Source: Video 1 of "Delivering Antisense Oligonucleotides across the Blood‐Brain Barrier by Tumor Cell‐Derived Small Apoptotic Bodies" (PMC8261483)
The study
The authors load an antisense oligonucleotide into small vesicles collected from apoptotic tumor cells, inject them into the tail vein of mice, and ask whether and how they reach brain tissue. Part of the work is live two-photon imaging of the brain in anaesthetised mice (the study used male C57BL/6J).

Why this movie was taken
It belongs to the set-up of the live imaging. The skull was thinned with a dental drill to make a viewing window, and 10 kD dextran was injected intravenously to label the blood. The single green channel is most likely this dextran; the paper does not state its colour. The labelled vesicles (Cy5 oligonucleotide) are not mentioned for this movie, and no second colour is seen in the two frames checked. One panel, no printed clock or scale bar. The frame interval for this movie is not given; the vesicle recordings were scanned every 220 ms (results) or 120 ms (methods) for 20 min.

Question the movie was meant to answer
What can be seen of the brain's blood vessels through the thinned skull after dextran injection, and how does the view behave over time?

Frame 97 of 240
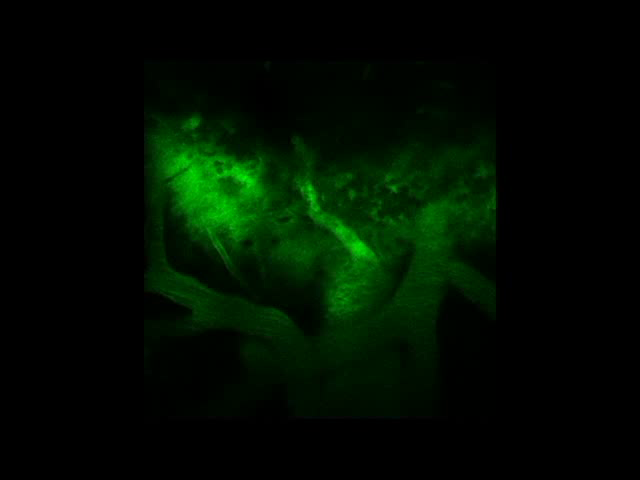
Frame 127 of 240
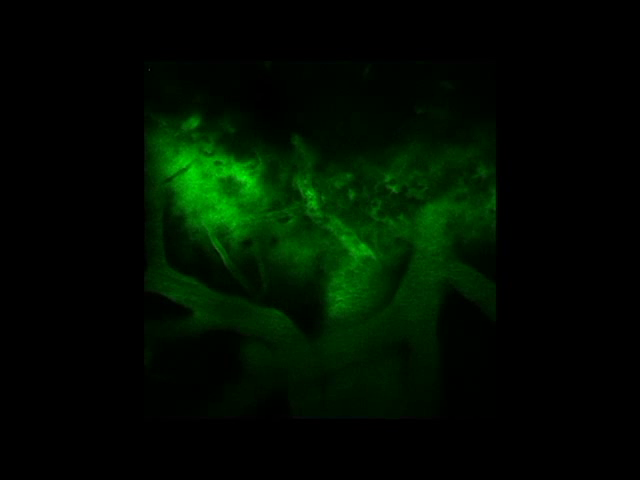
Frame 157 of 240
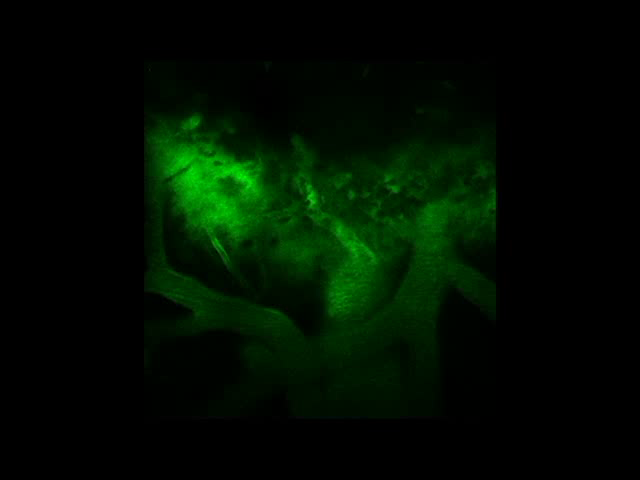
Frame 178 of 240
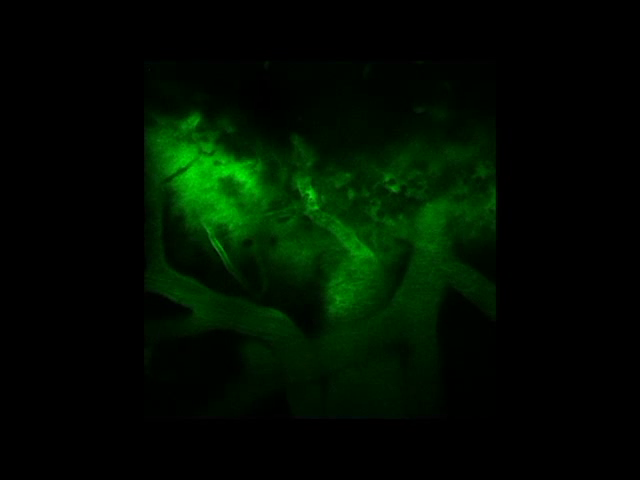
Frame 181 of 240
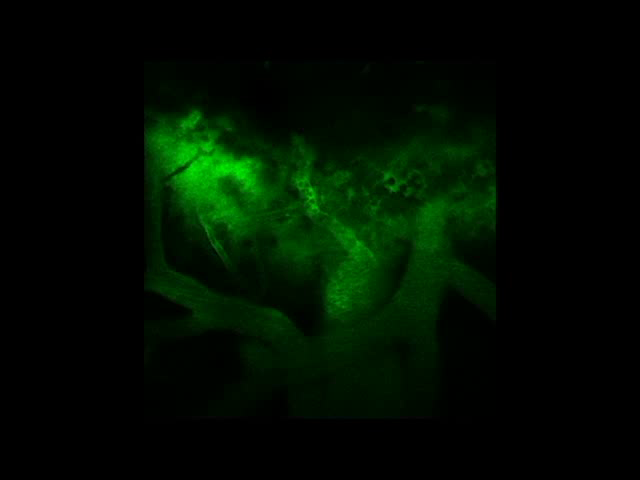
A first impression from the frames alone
Local dimming of one vessel tree reverses although the tissue depth does not return to its earlier plane. Seen: the side branch and the segment above the branch point dim by frame 97. The stretch downstream dims about one scan later, stays dim for roughly 20 scans, and recovers at frames 230-238. Nearby tissue drifts in depth at about the same time (97-127), so drift could explain the onset. At frames 230-238, however, the patch still shows the drifted plane: only the small oval dark body is present, the three-body cluster has not returned, and the vessel is bright anyway. Depth alone therefore does not explain the recovery. Inference: the share of red cells entering this tree rose and then fell, for example through uneven sharing of plasma and cells at an upstream branch. The large trunks do not follow, which argues against a body-wide change in tracer. In such a vessel, vesicles carried in plasma would arrive unevenly.

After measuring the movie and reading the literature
One brain vessel tree dims, then recovers
In one movie of one mouse brain, the dye signal in one small branching vessel fell by about a fifth for roughly 21 scans and then returned while nearby tissue and large vessels did not follow, so something about that vessel's contents changed, though the cause was not measured.

The cause of this event cannot be settled here: no red cell was labelled, the scan interval is unknown, and the upstream branch is out of view. What is seen is one event in one vessel tree in one movie.

The movie shows brain vessels through thinned skull with dextran in the plasma. Its 240 frames contain 40 different scans. A narrow Y-shaped vessel dims from about 137 to 112 grey levels above its branch and 118-148 to 96-116 downstream, for about 21 scans, then recovers fully or in part in the last two scans. The side branch follows. The wide neighbouring vessel, trunks and tissue only drift.

Tissue depth explains half or more of the vessel signal but not the step: a two-state term raises the explained share from 0.52-0.64 to 0.77-0.85. As a placebo, the same term was fitted in 409 patches away from the tree. None exceeded t = 5.1 or an 8% change, against t = 5.7-8.2 and 15-19% in the tree. Scans displaced to a similar plane separate bright from dim cleanly in two of four vessel regions. The effect map draws the tree and a band along one edge of the larger vessel below. In Video 2 a vessel also dims reversibly, but tissue dims too, as expected for focus. Video 3 shows no such step. So there is no repeat in two movies.

Upper parts switch one scan before the downstream stretch at onset and at recovery. This suits a change carried by flow, yet the band below is already partly dim at onset, so a clean front is not established.

A larger share of red cells is the favoured cause, at even odds. The downstream profile flattens and dark area rises, but dark area and spots do not fall again at recovery and texture variation does not increase. Slower flow could look the same; a complete standstill is not favoured, because lumen texture changes between scans. Uneven sharing at an upstream branch is only a suggestion, and vesicle arrival is not tested.

The paper uses the movie only to show that vessels are visible; Figure 2 and the supplement text show nothing of this vessel. The nearest work read, PMC9191662, already shows plasma-only branches and fluctuating flow in mouse cortex. What is left is a single unreported example of a familiar kind. Line scans with labelled red cells would decide the cause.

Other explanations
1. Focus drift or motion, including displacement of this vessel alone (12%). For: depth explains 52-64% of variance, onset coincides with drift, matched-depth test is clean in only 2 of 4 regions, and vessel centroid moves by about 0.3 px at dimming and up to 1 px above the branch at recovery. Against: 0 of 409 placebo patches, edge slope not lower when dim (0.206 to 0.224 downstream), and in Video 2 a focus-like change dims tissue too.
2. Flow-speed change or partial stall upstream (30%, overlaps the red-cell reading). A full standstill is not favoured: lumen texture correlates weakly between scans when dim (0.07 above, 0.15 downstream; before, 0.00 and 0.27; belly 0.00; the tissue value 0.89 was computed without mean subtraction so is only a rough positive control). Speed itself was not measured.
3. Calibre change (5%). Half-height width is 11.0 then 11.0 px above, and 13.7 then 15.6 px downstream. Fixed-level width falls instead (16.1 to 14.3, 18.3 to 16.7), as a lower peak alone would give. A small change is not excluded.
4. Bleaching, clearance or gain (under 2%): local and reversible.
5. Compression or repeated frames (under 2%): last frame of each unique scan used.
6. Raster timing could mimic the order, not the dim state; scan direction is unknown.

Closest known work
Nearest, opened in passages: PMC9191662, fast two-photon imaging in mouse cortex. Same: red cells as dark shadows in dyed plasma, a daughter branch carrying only plasma, fluctuating flow, and weakly correlated velocity across a vessel where venules converge. Differs: cells resolved, and no tree-wide dim-and-recover spell in the passages read. Left as new: one example of a connected tree changing brightness together and reversing while its neighbours do not; the cause is open.
Also opened in passages: PMC6750893, red-cell distribution fluctuates in time in capillary networks and such fluctuations remain poorly known; PMC12340613, stalls lower flux nearby and may disturb hematocrit through phase separation; PMC10495839, most capillary stalls last under 8 s; PMC7571285, red-cell redistribution in vitro after local dilation; PMC6716780, hematocrit from dark shadows in plasma line scans. Not opened: PMC6277127, PMC12119086.

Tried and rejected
Red-cell texture and dark-spot counts as proof: texture did not rise, spots did not fall at recovery. A clean travelling front: broken by the band and by the left part of the side branch at scan 16; lag correlations peak broadly at -1 to 1 scan. Flow direction in the side branch: too noisy. First traces in Videos 2 and 3 were misplaced and redone. Video 2 as a repeat: rejected on the map. The striped vessel at left: no significant effect (t = 0.9). A last literature search was refused at the limit.

